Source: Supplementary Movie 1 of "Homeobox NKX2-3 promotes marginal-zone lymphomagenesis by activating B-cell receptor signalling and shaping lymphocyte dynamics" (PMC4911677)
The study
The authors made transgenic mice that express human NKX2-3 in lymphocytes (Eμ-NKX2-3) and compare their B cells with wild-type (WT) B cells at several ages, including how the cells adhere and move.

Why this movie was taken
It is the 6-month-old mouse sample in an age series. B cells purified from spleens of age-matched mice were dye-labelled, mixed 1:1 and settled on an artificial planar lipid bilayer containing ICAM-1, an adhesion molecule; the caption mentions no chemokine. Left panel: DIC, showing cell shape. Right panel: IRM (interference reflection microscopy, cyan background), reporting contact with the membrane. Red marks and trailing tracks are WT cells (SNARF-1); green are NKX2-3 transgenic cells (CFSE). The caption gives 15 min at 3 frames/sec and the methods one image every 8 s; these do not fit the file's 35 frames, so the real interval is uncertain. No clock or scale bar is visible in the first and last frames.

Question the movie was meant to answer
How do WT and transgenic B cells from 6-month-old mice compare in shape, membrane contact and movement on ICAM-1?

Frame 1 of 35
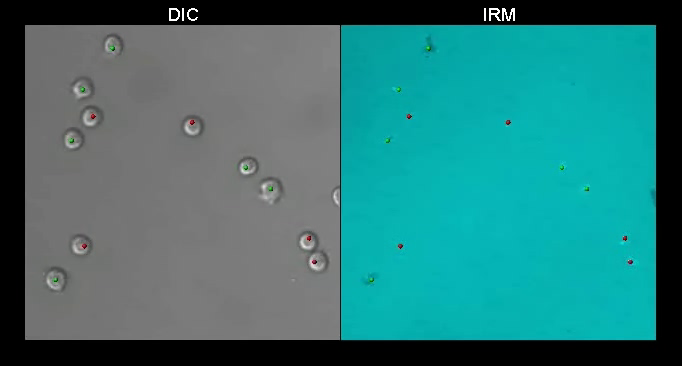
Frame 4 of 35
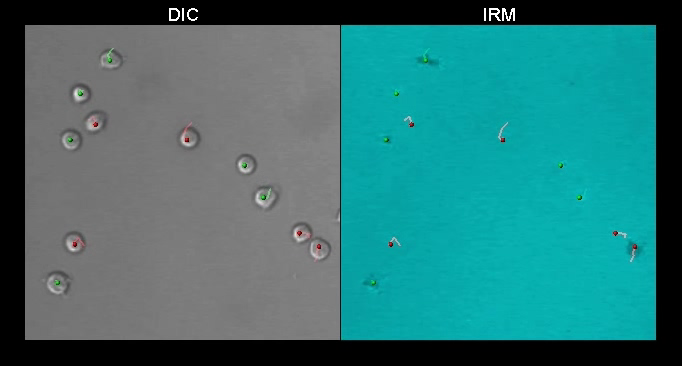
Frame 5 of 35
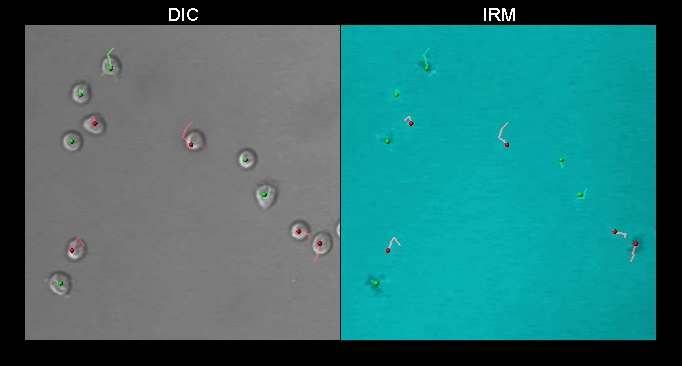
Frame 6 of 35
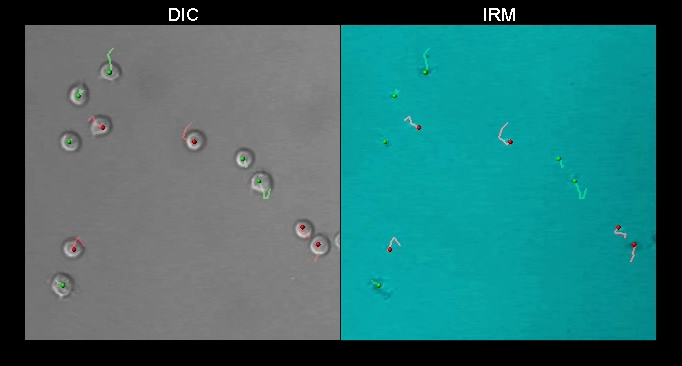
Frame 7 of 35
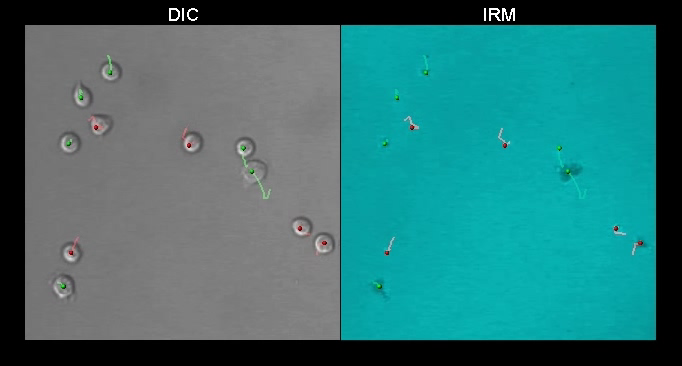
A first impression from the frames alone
A WT cell without a footprint goes about six diameters, mostly one way. Seen: this cell stays round and never shows more than a trace of IRM contact. By eye it still ends about six diameters from its start, moving almost steadily toward the lower edge with small zigzags to the sides. The notes judged it interval by interval as drift and did not add up the path. Its net travel is large even beside the main crawler, which ends about ten diameters away. Inference: the zigzag may be Brownian motion and the trend a slow local flow or slope. Alternatively the cell rolls or swims amoeboid-style with contacts too small or too brief for IRM. If it is drift, any speed measured from tracks alone is inflated for non-adherent cells.

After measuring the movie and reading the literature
A round B cell moves without visible grip
One round normal B cell with no visible contact with the adhesive membrane still ends five to six cell widths away, most likely by passive drift plus random jiggling, although no shared drift could be shown in its neighbours.

First, what is missing: no bead, fixed-cell or LFA-1-blocked control exists in these files, and the substitute test, whether contact-free neighbours share the drift, came out negative in this movie. The cause is therefore inferred.

The observation itself is right for this one cell. It is found in 35 of 35 frames and moves 125 px down and 2 px sideways along a 217 px path, five to six diameters. The downward bias exceeds a random walk (sign-flip p<1e-4) and persists in both halves. The cell stays round, aspect at most 1.12. It has no dark IRM footprint in any frame, while five adherent tracks do. A weak texture excess mostly disappears away from the drawn marker: 3 of 15 usable frames at 6 px, 0 of 4 at 8 px. A faint bright fringe may remain, and a very small contact could hide under the marker. The stage did not carry it: a surface speck shows no trend and another round cell barely moves.

The most likely cause is passive: Brownian jiggling of a settled, non-adherent cell with a slow local flow or slope. At about 26 s per frame and an assumed 7 um cell, wall-hindered diffusion predicts roughly the jitter seen, and the bias is only about 0.04 um/s. At 8 s per frame the jitter would be too large.

Several measurements go against this. None of the 3 other contact-free tracks in the movie matches the focal drift; in frames 1-18 the best comparison cell moved (-11,-2) px while the focal cell moved (0,+55). No single movie shows a significant common direction. For it, two contact-free cells in the 12-month movie also travel far down and right, and 17 of 23 contact-free tracks over six movies go downward, but this is post hoc. Roundness does not exclude swimming: lymphocytes are reported to swim with little deformation (cited in PMC12148041). I therefore give active motion about 0.2.

The first reader's warning about inflated speeds is sound in principle. It is not shown to affect the paper: adhesion is scored as IRM-positive, velocity is plotted for motile cells, and only about 13% of WT cells adhere and 4% are motile. Supplementary Fig. 6 adds high adhesion with chemokine. None of these plots the displacement of contact-free cells.

Verdict: a real displacement of one cell, probably passive and unproved, of low interest. It is a reminder to require contact before scoring motility.

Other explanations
1. Minute or brief LFA-1/ICAM-1 contacts (rolling, amoeboid): about 0.12. For: neighbours do not share the trend; faint bright fringe; the marker can hide small contacts. Against: 0/35 dark frames; round throughout. Rotation not readable under the marker.
2. Adhesion-free swimming: about 0.10. For: lymphocytes are reported to swim by membrane treadmilling with little role for deformation (stated in PMC12148041), so roundness does not exclude it; amoebae swim about 3 um/min with persistence (PMC3212573), near the bias of about 2.5 um/min under my assumed scale. Against: no visible polarisation; resting WT B cells without chemokine. No test here excludes it.
3. Pure diffusion: about 0.05. Against: sign-flip p<1e-4; weakened by choosing an extreme among about ten cells.
4. Push or tow by neighbours: about 0.07. The focal cell is isolated; cell 1 did move up beside a crawler.
5. Stage or tracking error: about 0.03. Against: speck and cell 7 do not follow; two centre estimates agree.

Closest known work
Nearest opened:
- PMC12148041 (opened, keyword passages): Drosophila fat body cells swim in a random walk; it cites in-vitro swimming of T lymphocytes by membrane treadmilling (Aoun 2020), and addresses passive movement by checking whether neighbours move independently and by blocking myosin. Same: movement without substrate adhesion, and the active-or-flow question. Differs: cell type, visible deformations, and a perturbation test absent here. By its neighbour criterion, independent motion argues against strong shared flow, which counts against my reading.
- PMC3212573 (opened, passages): 8 detached amoebae swim about 3 um/min with persistence and protrusions; the focal cell shows none.
- PMC4911677 (opened, source): same assay, IRM+ scoring, nothing on drift.
- PMC7231302 (opened by keyword only, a check: no match on drift, Brownian, non-adherent).
- PMC7499394 (Aoun 2020, tried, not in open collection): not read.
- PMC10651737 and PMC8538285: search abstract only; adhesive migration on ICAM-1 and a bilayer chemotaxis device.
Left as new: only one track of an IRM-negative WT B cell in this assay, cause unproved; not a new phenomenon.

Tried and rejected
- Common flow by step correlation: best contact-free neighbour 0.33 in y; no shared flow.
- Matched half-movie displacements: focal (0,+55), (+2,+70); cell 0 (-11,-2), (-21,+39); cell 4 (+29,+4), (-12,-32); cell 7 near zero. Against shared flow.
- Per-movie direction tests: none significant.
- Debris as tracer: free speck lost after frame 29.
- DIC smudges as stage reference: fixed in the frame like optical dirt.
- Rotation: hidden by the marker.
- IRM texture away from overlay: excess mostly vanishes, but usable frames fall to 15 and 4.
- Aoun 2020: unavailable.

